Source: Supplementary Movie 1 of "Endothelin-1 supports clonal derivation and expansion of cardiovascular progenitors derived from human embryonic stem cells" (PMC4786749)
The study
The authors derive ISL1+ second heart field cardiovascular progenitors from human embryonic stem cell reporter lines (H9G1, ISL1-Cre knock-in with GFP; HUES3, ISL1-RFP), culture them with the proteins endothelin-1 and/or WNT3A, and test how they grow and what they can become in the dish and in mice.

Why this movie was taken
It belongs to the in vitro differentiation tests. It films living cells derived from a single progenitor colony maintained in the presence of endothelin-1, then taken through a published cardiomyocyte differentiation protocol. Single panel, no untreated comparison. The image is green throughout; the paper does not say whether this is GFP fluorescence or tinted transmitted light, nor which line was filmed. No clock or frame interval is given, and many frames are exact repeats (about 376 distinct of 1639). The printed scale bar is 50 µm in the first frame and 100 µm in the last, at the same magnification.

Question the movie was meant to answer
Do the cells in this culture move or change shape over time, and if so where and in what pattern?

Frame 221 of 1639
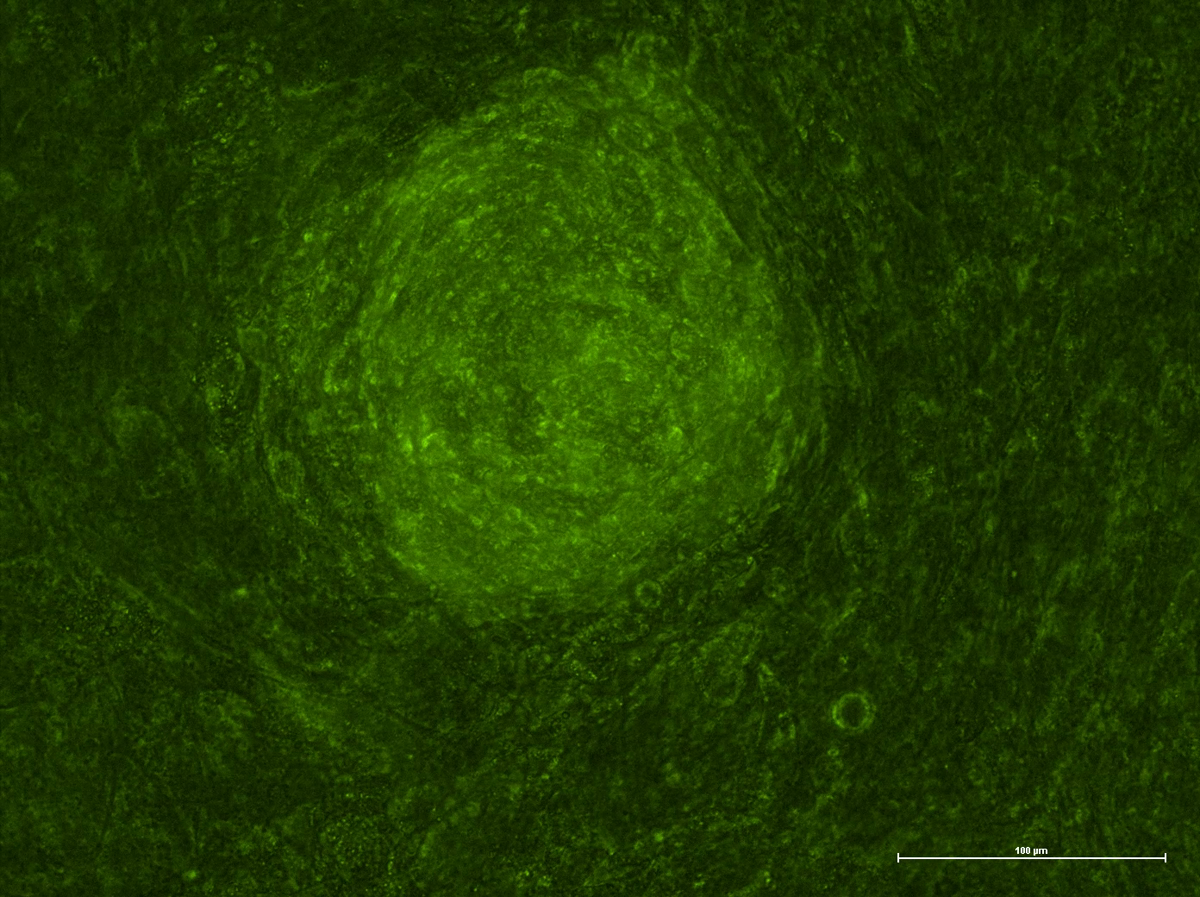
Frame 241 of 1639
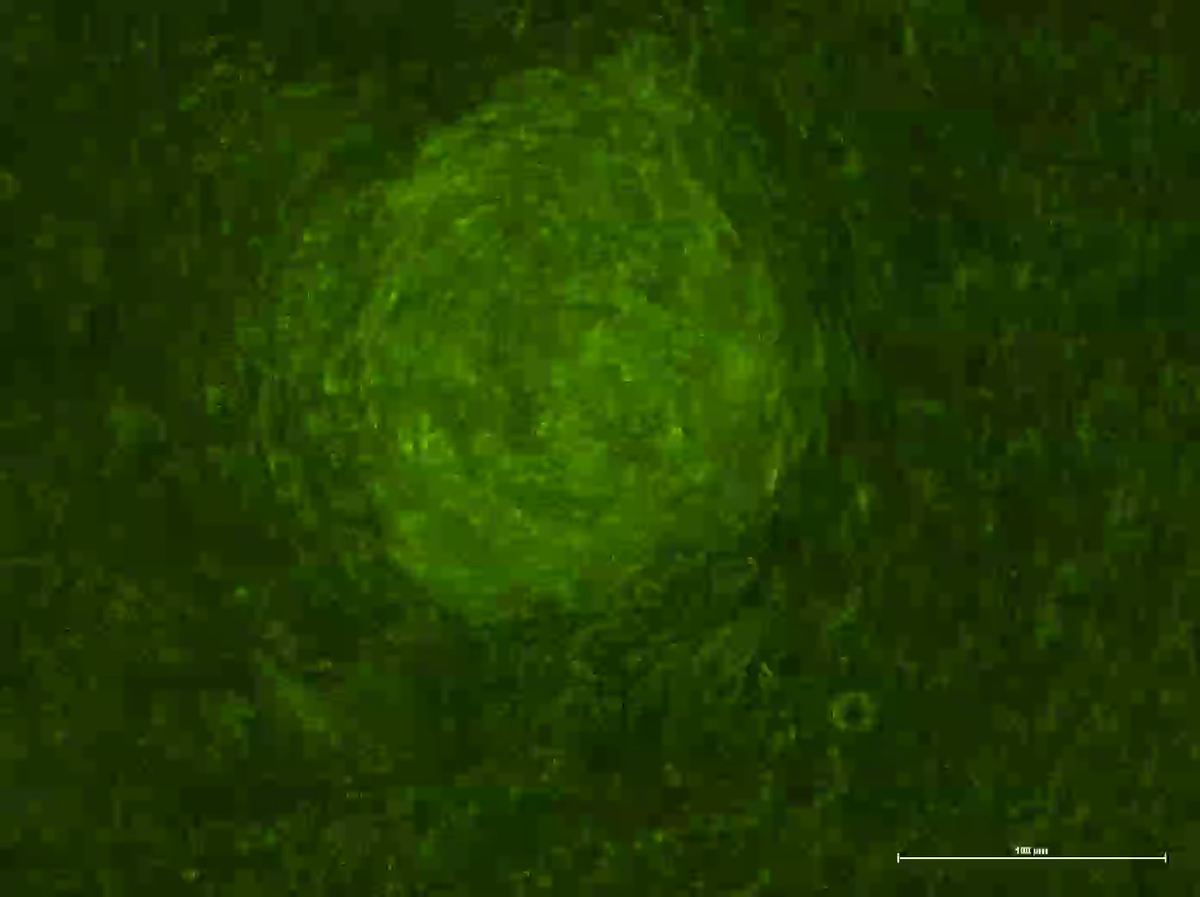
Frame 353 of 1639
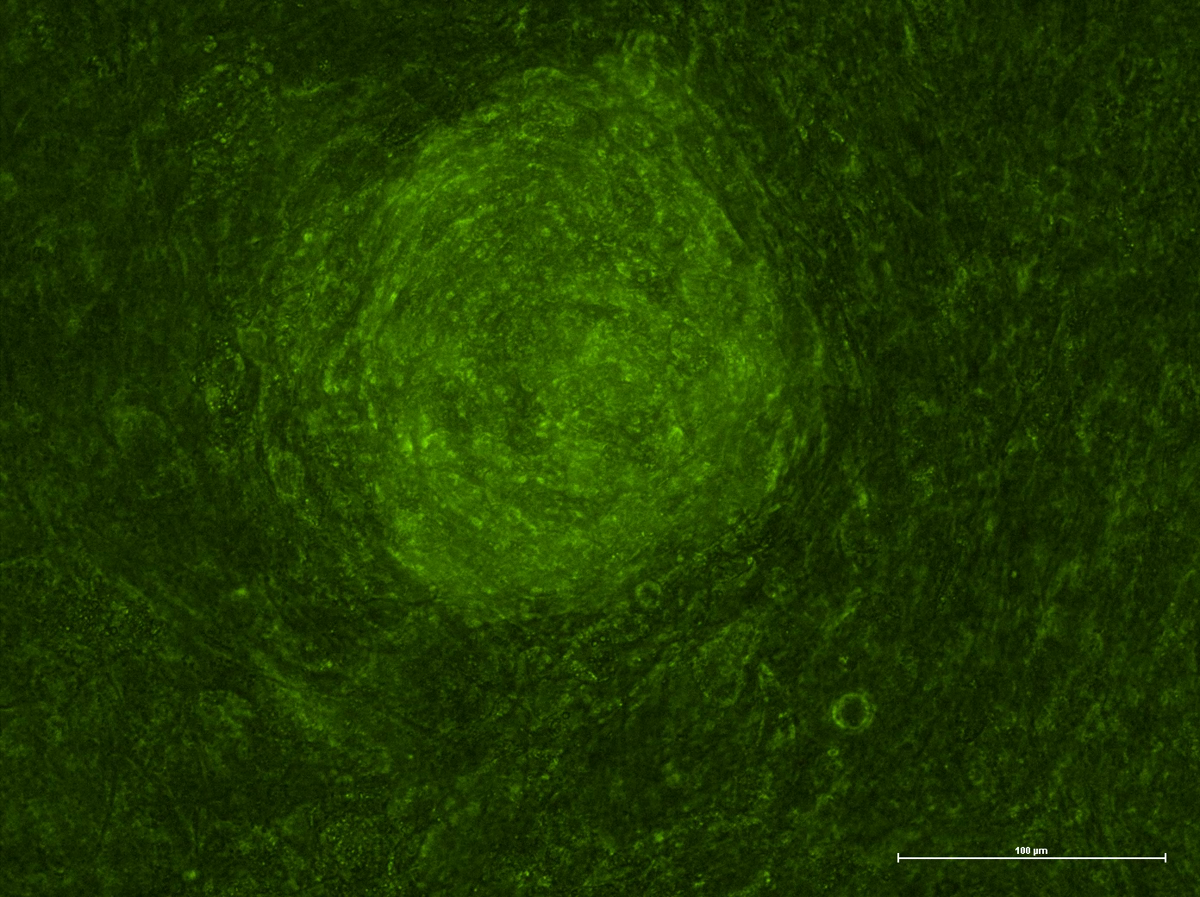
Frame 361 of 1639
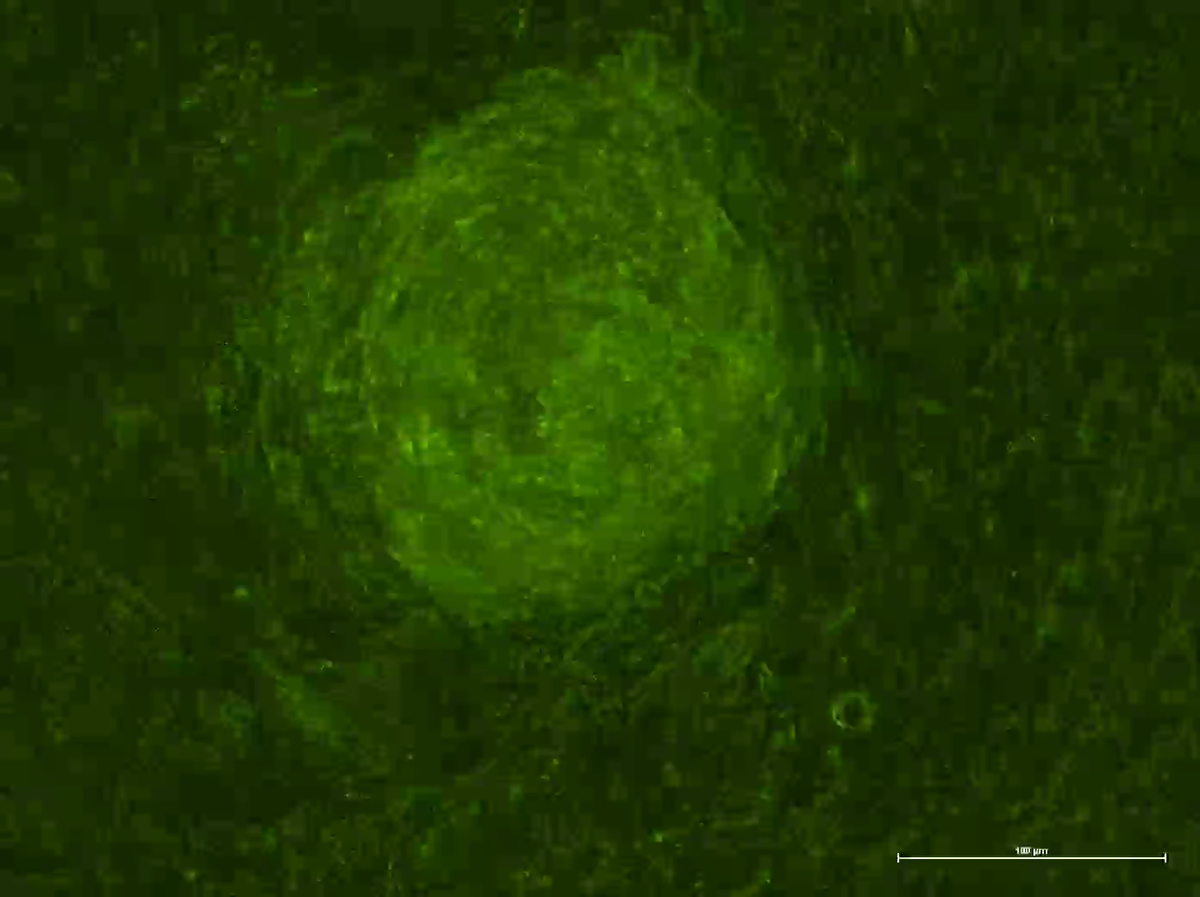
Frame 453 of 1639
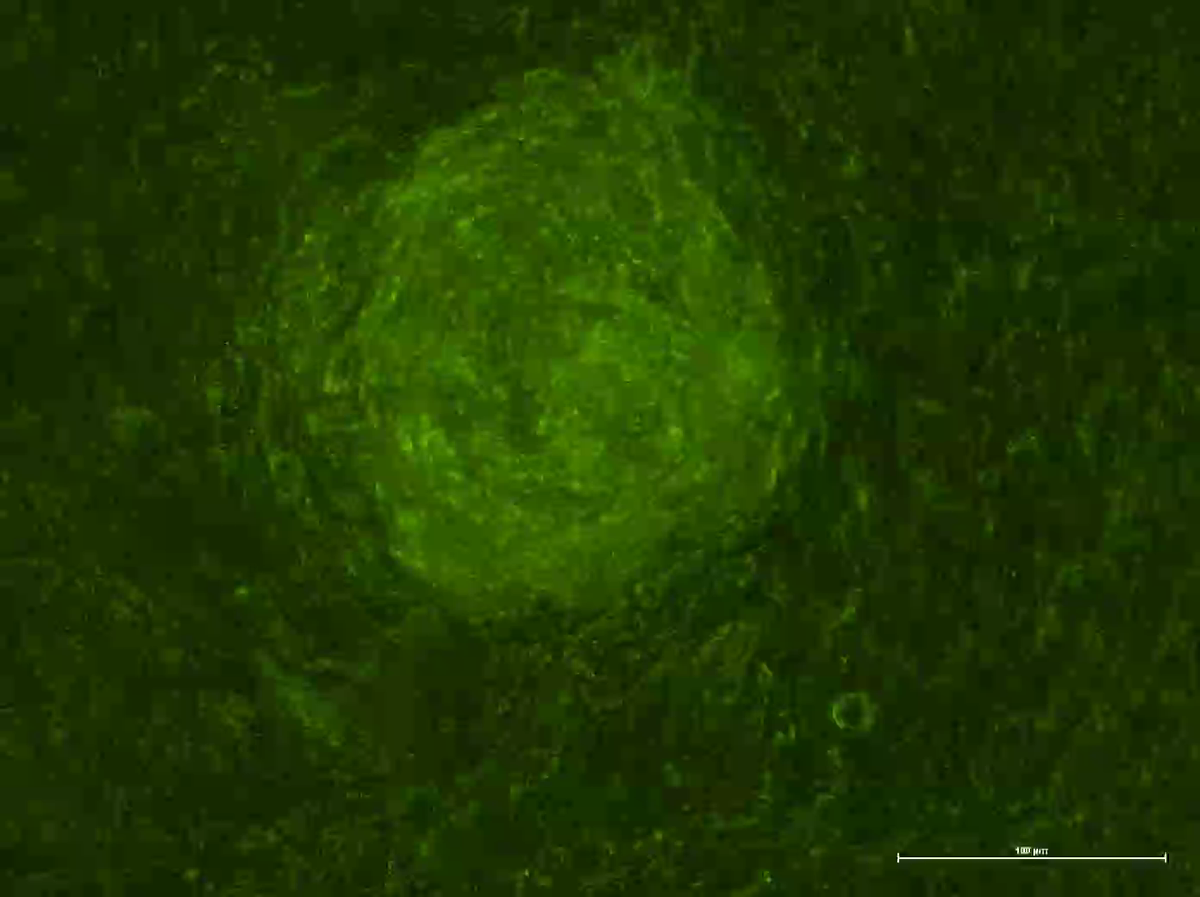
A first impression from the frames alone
Beats fall into an alternating single, triplet, single, triplet sequence with a repeat of about 830 frames. The recorded onsets (111, 385, 548, 705, 955, 1215, 1375, 1518) give intervals of about 274, 163, 157, 250, 260, 160 and 143 frames: long, short, short, long, long, short, short. So the rhythm is not just irregular. One isolated beat is followed by a run of three, then the sequence repeats. Beats four apart are separated by about 844, 830, 827 and 813 frames. In excitable tissue, such grouping can arise when two pacemaker sites compete, when a pacemaker is intermittently blocked on its way out, or when slow calcium loading controls bursts. Long-to-short ratios near 1.7 do not fit simple dropped beats. Only seven intervals exist, so chance grouping is a serious alternative. A partly re-used or looped clip must also be excluded, although the non-constant spacing and the early dimming, which does not recur, argue against an exact loop.

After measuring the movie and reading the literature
Uneven heartbeats, but no proven repeating pattern
A patch of human heart-like cells really does beat with long and short rests between beats, but one further beat, caught as the film opens, came too soon for the proposed "one, three, one, three" cycle, and eight rests from one mound are too few to show any order.

The central test cannot be run: whether a cycle of beats recurs needs many cycles, and this file holds less than two, from one mound, with no clock and no companion movie. What follows is narrower.

Heart-muscle cells made from human stem cells beat by themselves, often unevenly. The first reader proposed that this mound fires one beat, then three, then one, then three, about every 830 frames.

The beats are real, and the reader timed them well. Displacement of image texture shows one dominant back-and-forth motion with eight filmed downstrokes; all seven intervals (277, 155, 157, 252, 264, 159, 140 frames) match the list. The tissue contracts in the same way each time (7 of 7 later maps correlate 0.98-0.99 with the first), and stays contracted 66-74 frames in 8 of 8 beats. Long gaps are therefore longer rests, not slowed playback. New pictures arrive every 11 frames throughout, and none of 3381 frame pairs about 830 apart looks like a copy.

The cycle fails its one available check. The film opens while the mound is relaxing from an earlier beat. Relaxation is so stereotyped that the same method dates 7 of 7 known beats within 5 frames. It places the uncounted beat 180-191 frames before beat 1, where the cycle needs about 252-277. This is 1 of 1 extra interval, and it is inferred, since the beat's onset was not filmed. A variant with free baseline failed its own control and was set aside.

Statistics are suggestive rather than convincing, and not all favour me. Of 35 possible orders, 3 would look like a period of four. With the extra interval, a permutation test at that period gives p=0.029, but the period was chosen after seeing the data; searching periods two to four gives 0.075. A loose tendency remains possible.

The cause of the long rests is untested. A hidden clock with skipped beats fits no better than chance. In 3 of 3 long rests I found no large local beat, but small ones would escape, and beat origins cannot be mapped at this frame rate.

The paper reports only that the cells contract; Figure 3 and the supplementary legends contain no rhythm. Nearest is PMC6773847, where clusters of such cells vary in beat interval without drugs, though mostly without two classes; another hESC tissue beats regularly. What is left as new is a two-class look in seven intervals of one mound, which is not enough to claim a pattern.

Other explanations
1) Strict single/triplet cycle: about 3%. Needed test: the next or previous interval. It came out against, 1 of 1.
2) Loose grouping from competing pacemakers or intermittent exit block: about 10%. Needed tests: start-site map and hidden local beats. Start sites could not be mapped (exposures 11 frames apart; block delays mostly within about half an exposure and weakly correlated between beats). Shared clock with skipped beats: best period 139.5 frames fits no better than shuffled intervals, P=0.53. Hidden local beats in 3 of 3 long rests: largest local residual 0.22-0.25 of a beat, not separated from noise; an injected 50% beat was recovered in 24 of 24 blocks, 30% in 20 of 24, 20% in 11 of 24. So large local beats are excluded, smaller ones are not. FOR: long rests are less than twice short ones.
3) Slow calcium loading controlling bursts: about 5%; no calcium or voltage signal.
4) Dropped, re-timed or looped frames: about 3%. Against: even 11-frame comb, constant contraction time, 0 of 3381 near-duplicate pairs at lags 780-880, one-way drift. A short hold exists at frames 13-30 only.
5) Other causes, including slow change during filming: about 4%. FOR: the last beat starts less relaxed and is smaller by peak-to-plateau measure (0.78 of mean), and the last two contractions are slightly longer (72 and 74 frames); part of the 0.78 reflects its shorter preceding rest.

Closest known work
Nearest: PMC6773847 (opened as passages). Same: hESC and hiPSC cardiomyocyte clusters show beat-interval variability without drugs. Differs: electrode recordings, mostly ellipsoid Poincaré plots. Left as new: only a two-class look in 7 filmed intervals of one mound, not shown to repeat.
PMC8178324 (opened as passages): intervals of hES cardiomyocyte clusters from video displacement, with coefficients of variation. Differs: no ordered grouping in the passages read.
PMC8802108 (opened as passages): tachycardia-like episodes and pauses in hPSC cardiomyocyte clusters. Differs: under aminophylline.
PMC6403385 (opened as passages): Poincaré and scaling analysis of hiPSC cardiomyocyte intervals. Differs: long series, no grouping in the passages read.
PMC12900431 (opened as passages): phase resetting and parasystole giving repeating interval patterns. Differs: imposed stimulus or patient ECG.
PMC3197640 (opened as passages): regular beating without drugs, irregular with proarrhythmic drugs; goes against calling irregularity universal.
PMC12905712 (abstract only, a check, not opened): Wenckebach grouped beating in a patient.

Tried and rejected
Loop or re-timing: rejected. In a check, without keyframe masking, residual correlation was also high at other lags (0.908 at lag 153), so that comparison alone was not decisive; a check adds the masked version with true repeats as positive control. Fixed clock with skipped beats: P=0.53. Start-site comparison: unresolved. Hidden local beats: first test failed its own control (15% injection scarcely recovered); second sensitive only to about 30-50%. A synchronous weak beat in the rests was not recovered when 10% was injected, so it is not excluded. Dating of the first beat with free baseline: failed its leave-one-out control (44.5-frame error in 1 of 7) and was set aside. Scripts that stopped with errors: checks, replaced by 6 and 34.

